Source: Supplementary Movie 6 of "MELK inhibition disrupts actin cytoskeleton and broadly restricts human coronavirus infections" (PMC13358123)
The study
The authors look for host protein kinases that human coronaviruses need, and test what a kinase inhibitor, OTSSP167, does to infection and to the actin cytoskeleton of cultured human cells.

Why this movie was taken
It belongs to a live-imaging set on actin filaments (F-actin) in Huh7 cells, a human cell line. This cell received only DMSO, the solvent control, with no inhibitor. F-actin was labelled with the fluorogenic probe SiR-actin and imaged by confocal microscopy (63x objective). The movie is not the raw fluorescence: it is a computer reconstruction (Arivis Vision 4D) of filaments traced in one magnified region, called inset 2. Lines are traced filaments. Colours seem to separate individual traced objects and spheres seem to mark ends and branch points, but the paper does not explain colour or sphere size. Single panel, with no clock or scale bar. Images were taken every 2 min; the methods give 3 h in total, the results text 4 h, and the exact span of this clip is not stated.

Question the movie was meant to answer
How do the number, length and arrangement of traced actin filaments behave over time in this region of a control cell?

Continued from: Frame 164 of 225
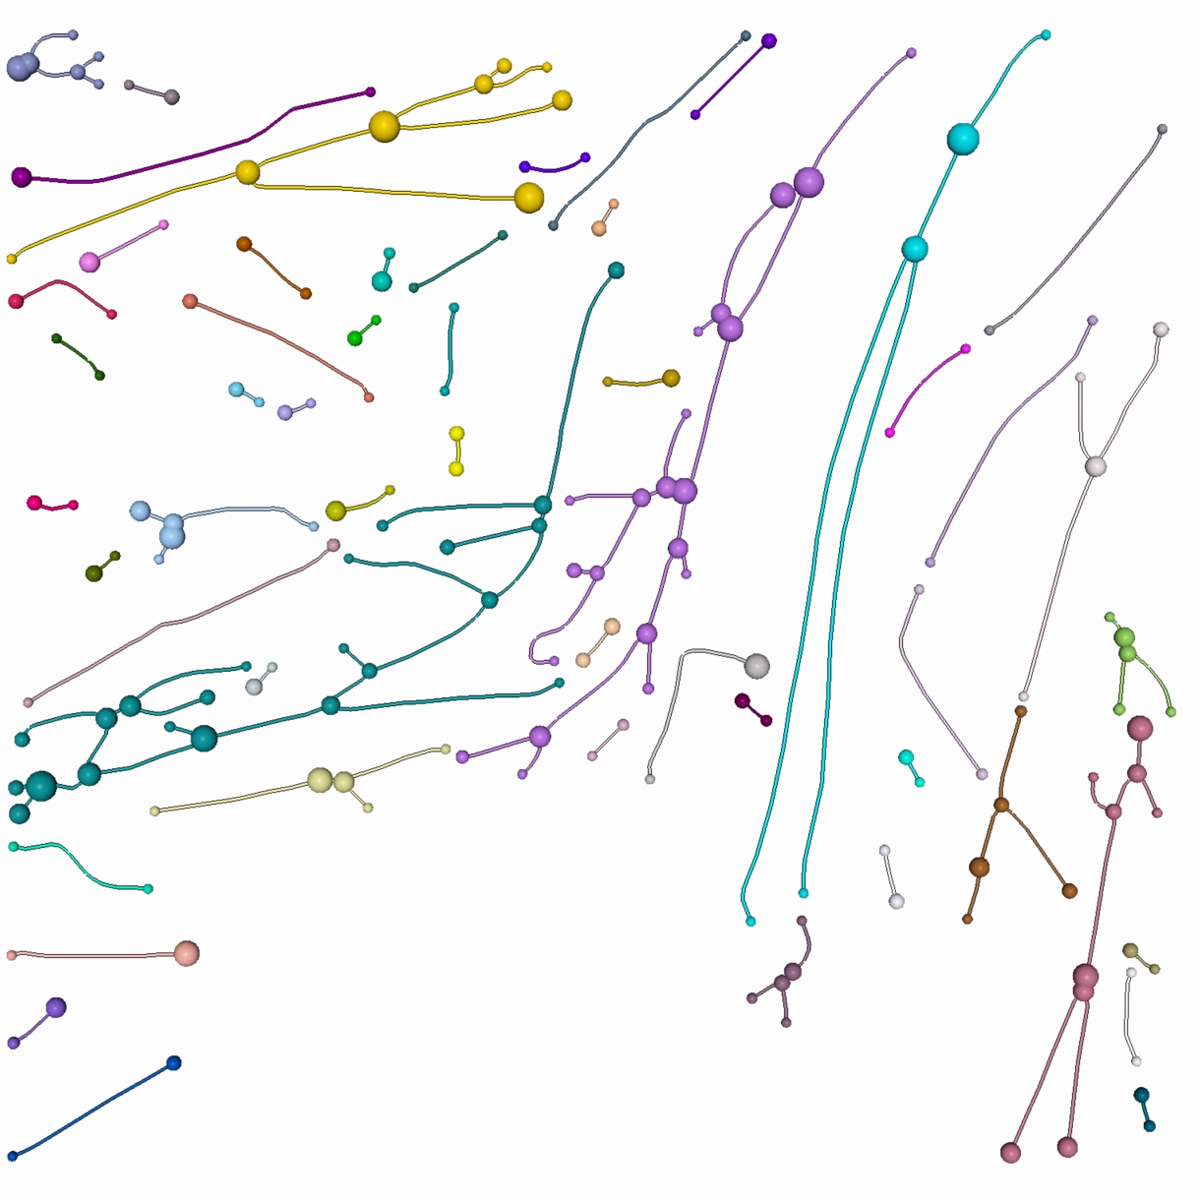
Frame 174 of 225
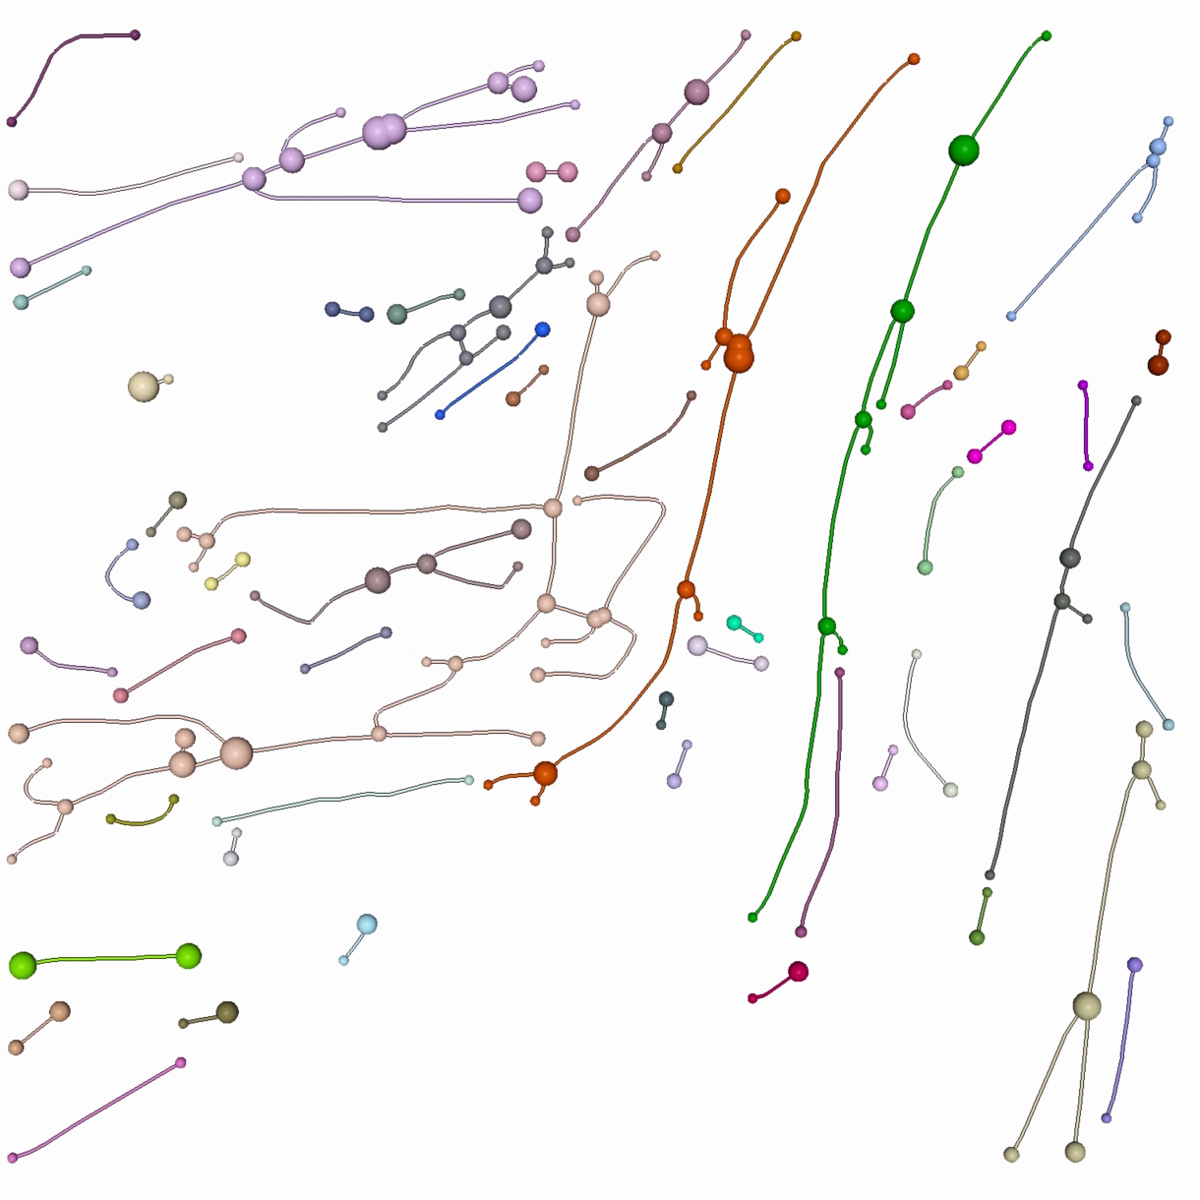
The control cell draws its two converging bundles together. They stay separate until late, when a single trace replaces both through their middle, with spurs along it and separate lower ends. In fluorescence both strands are visible before the merger, and their spacing shrinks from about 0.8 µm to below resolution in the middle and from 1.1 to 0.6 µm farther down. Their combined signal is largely retained, so lateral zippering, with crosslinkers the probable agent, fits better than fading of one strand.

The traces of the oblique network and the fork's bundle briefly unite, then separate with a branch reassigned. Several bridges appear midway, and the main one is traced across the gap for only a few time points. That bridge follows a straight rod whose tip meets the fork throughout in fluorescence, so the contact outlasts its trace. Afterwards the branch that descended from the fork's bundle connects only to the oblique trunk.

On the trunk's other side, its side arm meets an aligned segment end to end, producing one long strand only at the end, so its stability is unknown. The outer steep bundle regains a continuous course as the thin crossing bundle loses its far arm, supporting overlap there. Objects stay around fifty.

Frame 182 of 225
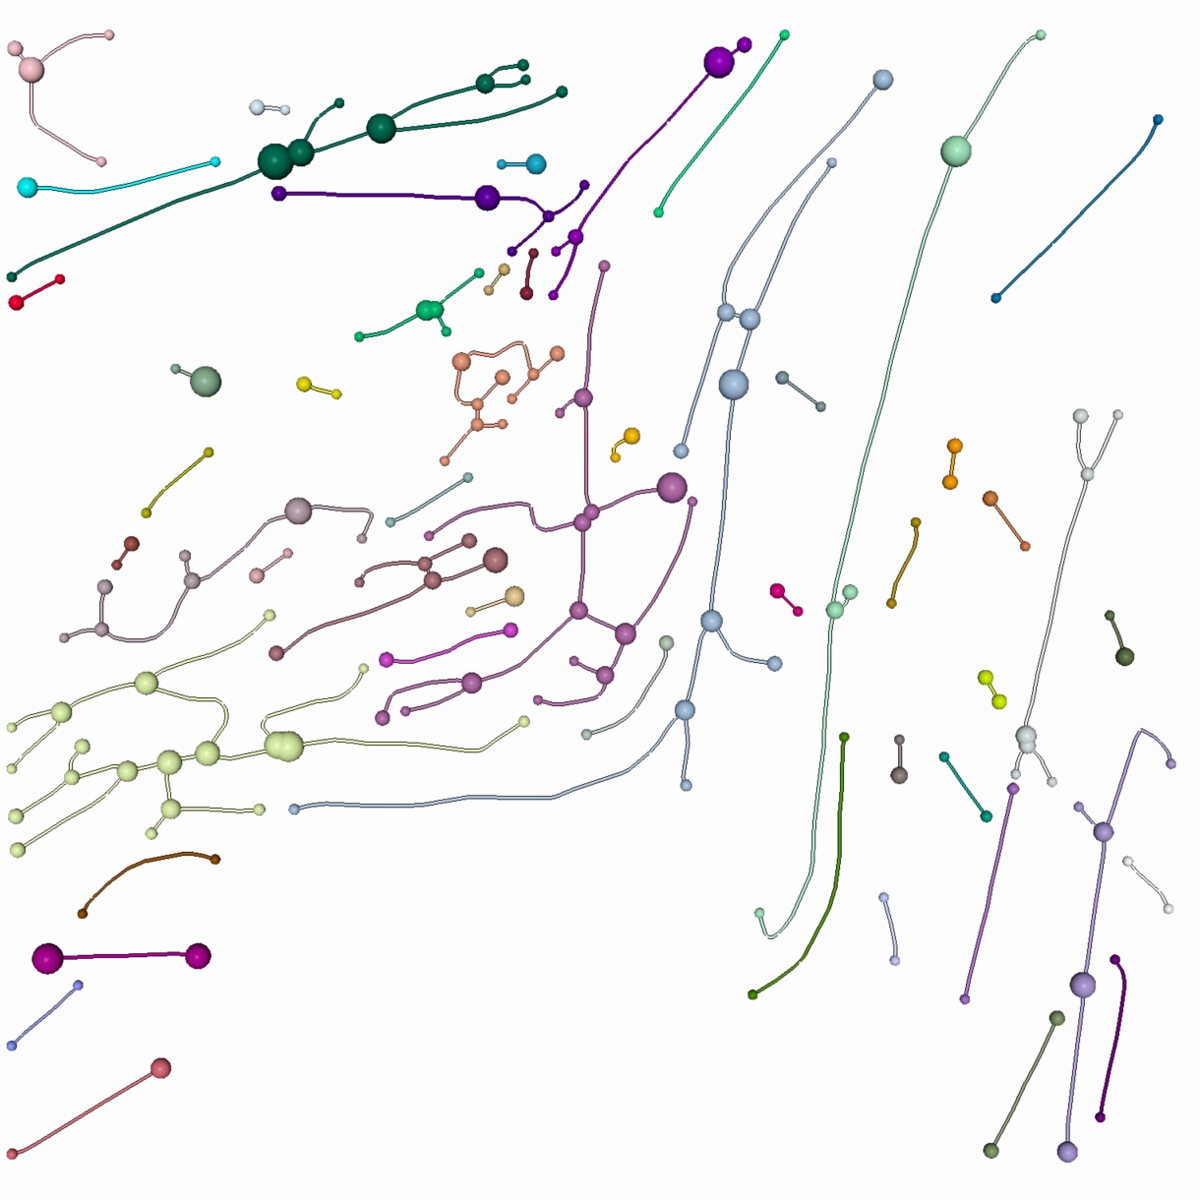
The control cell divides its oblique network in two while the steep framework beside it holds. The lower parallel bundles lose their link to the trunk and stay separate, within a few imaging intervals; weaker crosslinking or fading of one thin connector would both explain that. The trunk's long side strand, newly joined last time, breaks almost at once, so that end-to-end union was not stable.

On the side facing the fork, a curved branch closes a loop with the trunk, then opens at its corner, leaving two persistent arms. The trunk's traced union with the fork is again brief, but in fluorescence the upper rod still reaches the fork and a second straight rod becomes clear below it, running from the trunk to the fork. Physical contact or crossing is therefore sustained while its trace drops out.

At the fork, a spur lengthens into a third arm, as if two bundles run side by side with a short bridge. The converging bundles remain one strand through their middle and draw closer lower down, which supports zippering, though their lower ends are traced together only briefly.

The neighbouring cell's array loses its lowest branch, which persists intact. Objects stay near fifty, so connections change more than the bundles.

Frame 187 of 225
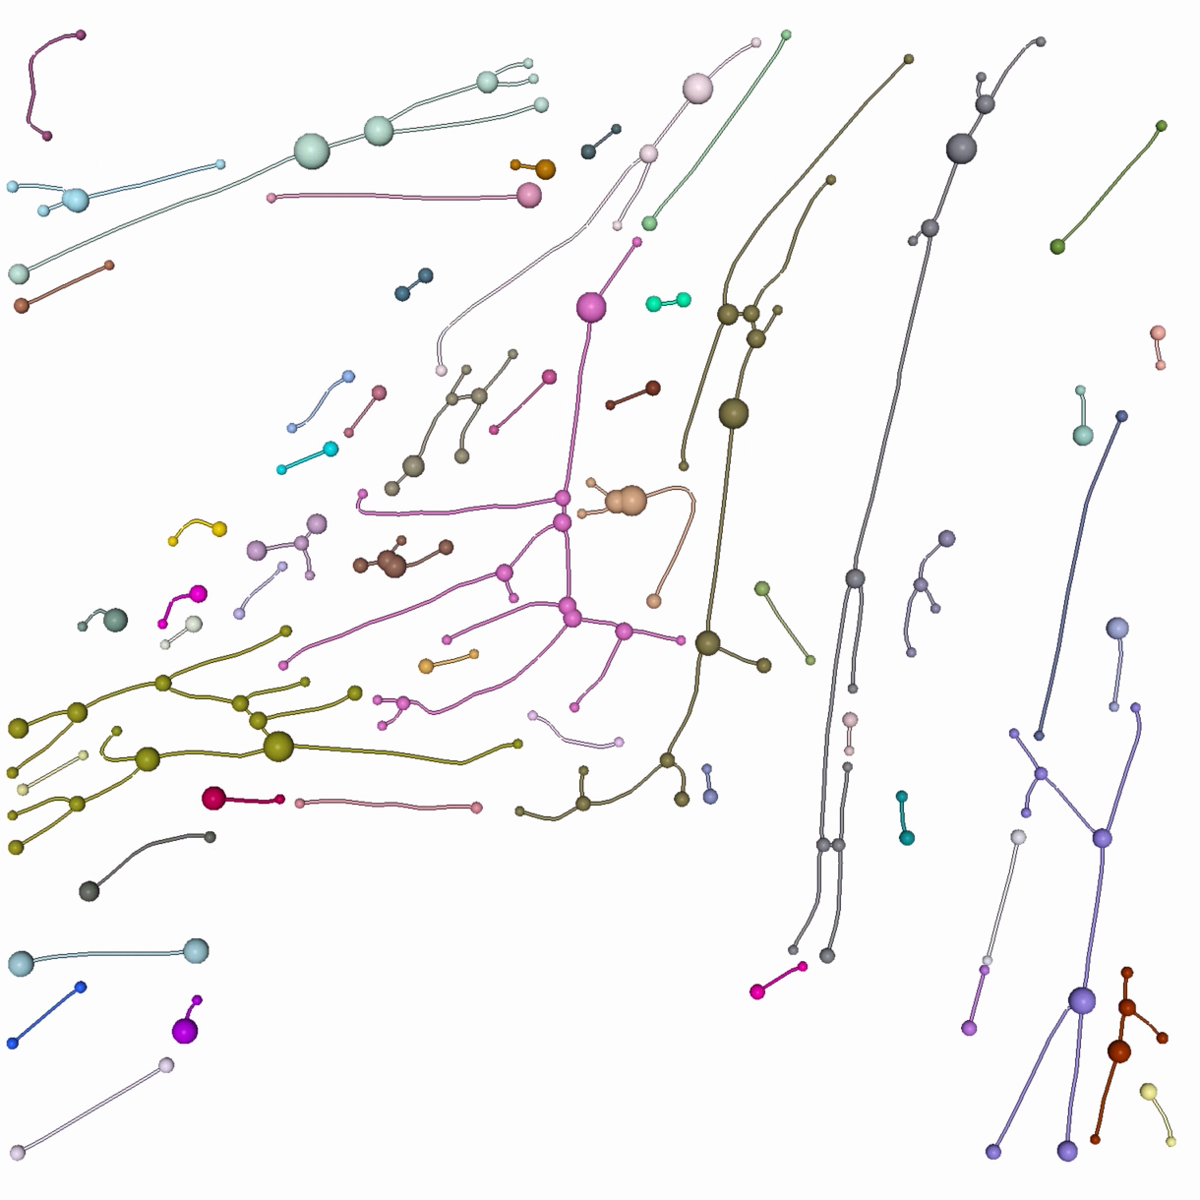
The control cell exchanges partners around its oblique trunk while the long bundles stay in place. The neighbouring side strand joins the trunk near its central junction and stays attached. On the side facing the fork, the two arms I called persistent lose the trunk but reconnect at their corner, which suggests one curved bundle with weak or overlapping contacts.

In the upper array, a bundle sends a long arm across ground held by short branches, then lengthens it toward the oblique group. End-to-end joining of dim actin explains this more readily than wholly new assembly.

The fork's long lower tail breaks early, but both pieces remain on the same line, favouring local thinning or a detection gap over loss of the bundle. The converging bundles regain a short bridge near their lower ends, and the lower parallel network splits and reconnects. Objects rise to the mid-fifties, partly as short segments accumulate, so this does not show a gain in F-actin.

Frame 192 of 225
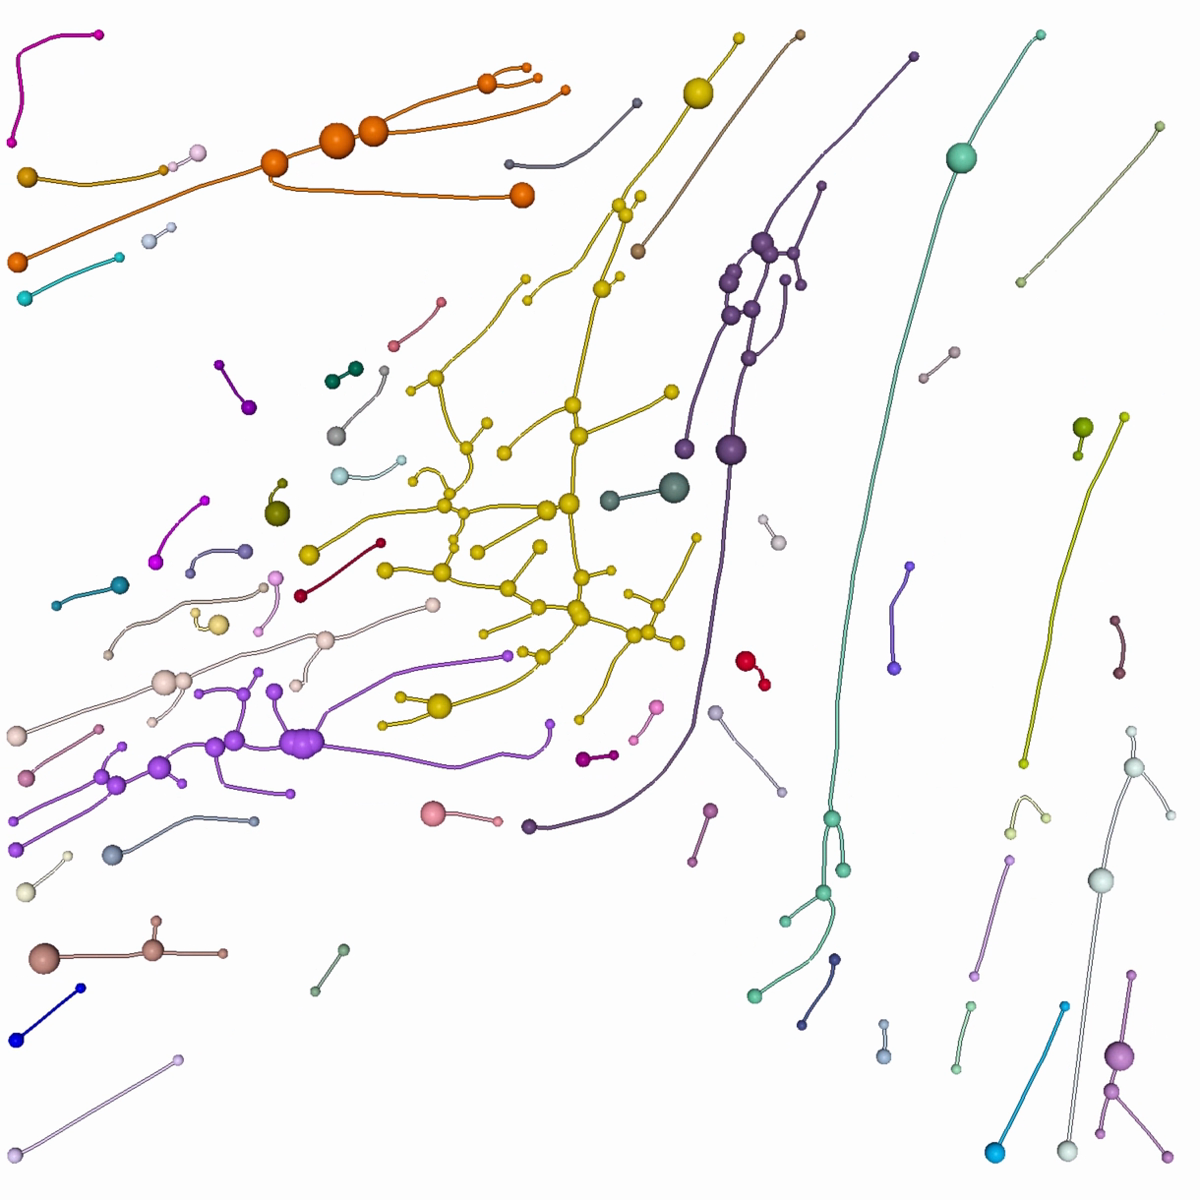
The control cell zips its converging bundles further toward their lower ends. The point where the two strands separate moves down in successive steps while the shared stem stays in place. In fluorescence both strands are visible approaching each other before they merge, so crosslinking or close packing explains this better than fading of one strand. Their lower bridge is lost, and one end is now a separate piece.

The oblique trunk and fork join in one large network with a lower parallel bundle, then separate again in the traces. In fluorescence the lower straight rod crosses both the trunk and the fork's tail throughout, without bending either one visibly, so it may lie over them rather than tie them together. Late on, the trunk instead meets a bundle descending from the cell's upper corner end to end, too recently to call stable. That bundle's new long arm breaks, and its far part joins the oblique network through short side links.

Beside the trunk, the two arms separate, and the descending one joins a lower branch, which weakens my single curved bundle interpretation. The fork's tail breaks and rejoins along its old course, supporting a detection gap. Objects stay near fifty.

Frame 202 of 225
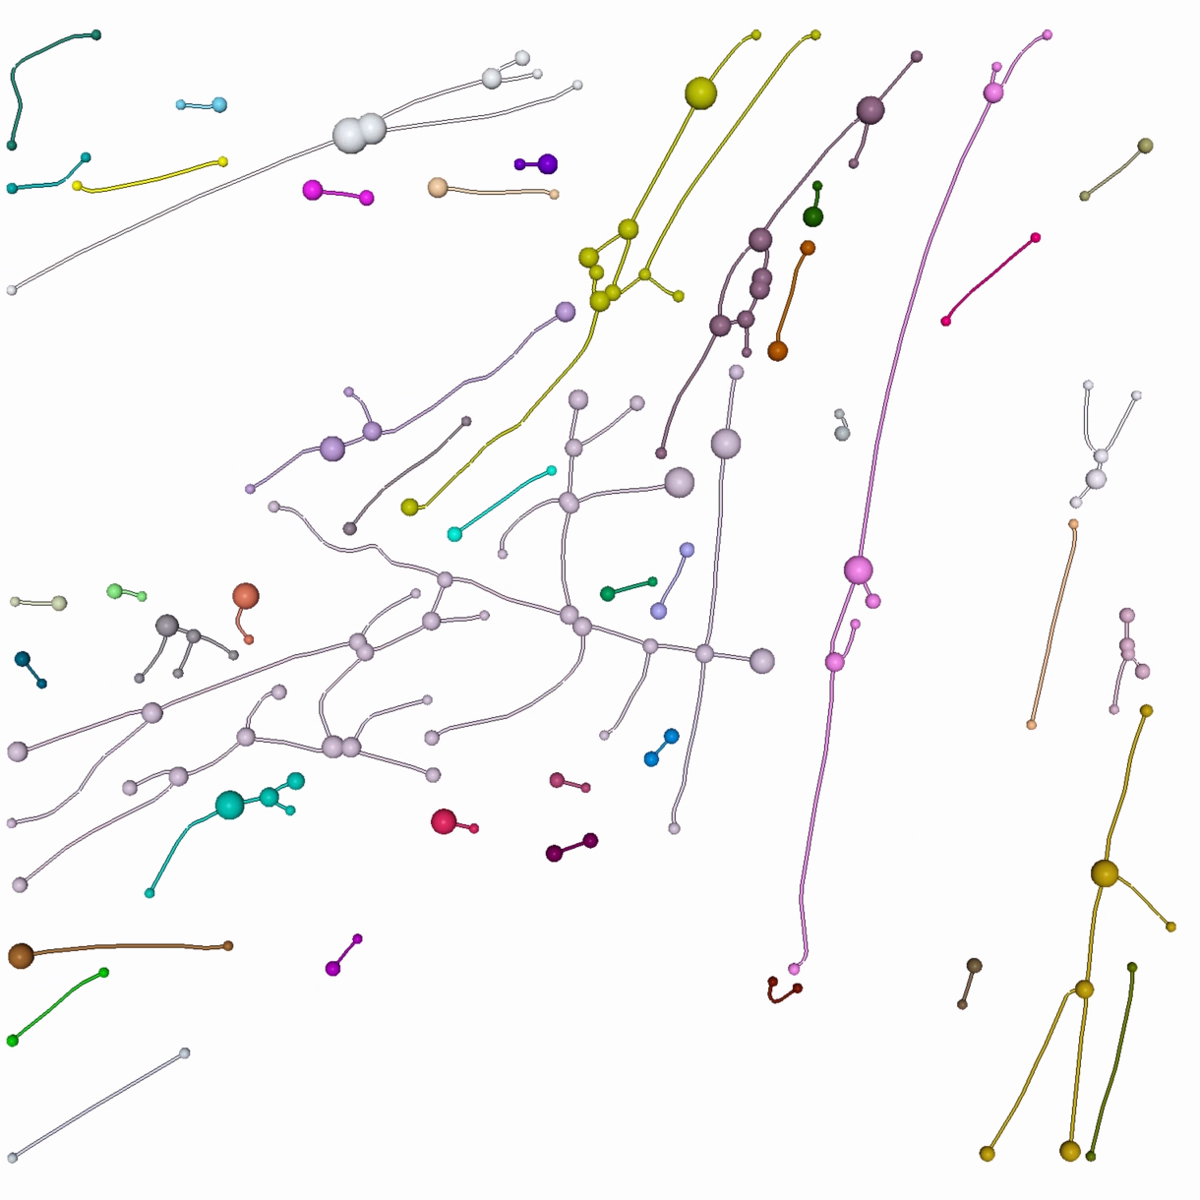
The control cell gathers its lower parallel bundles and oblique trunk into one network. They unite early and stay united, although the connecting bundle keeps changing. Closely packed bundles exchanging crosslinked partners would explain this, as would dim overlaps crossing the tracing threshold. The trunk's end-to-end union with the bundle from the upper corner persists for a while, then fails; the upper bundle instead continues into a long arm running beside the oblique network.

The straight rod from the trunk is again traced right across the fork's tail. A short piece appears beyond the tail, attaches to it as a spur, then lines up with the trunk's branch. Fluorescence shows the rod crossing there throughout, so the crossing is recovered by the tracing rather than newly made, and its straight course suits overlapping bundles. The tail's trace stays detached from the fork and later loses its curved end, so disassembly or leaving focus is possible.

The converging bundles become one strand almost to their base; the merged strand stays thick and bright in fluorescence, which supports zippering rather than loss of one partner. Near the far edge, two steep bundles hold a stable Y-junction. Objects fall to the low forties, partly through merging, and traced length also dips, but fluorescence holds steady, so F-actin loss need not follow.

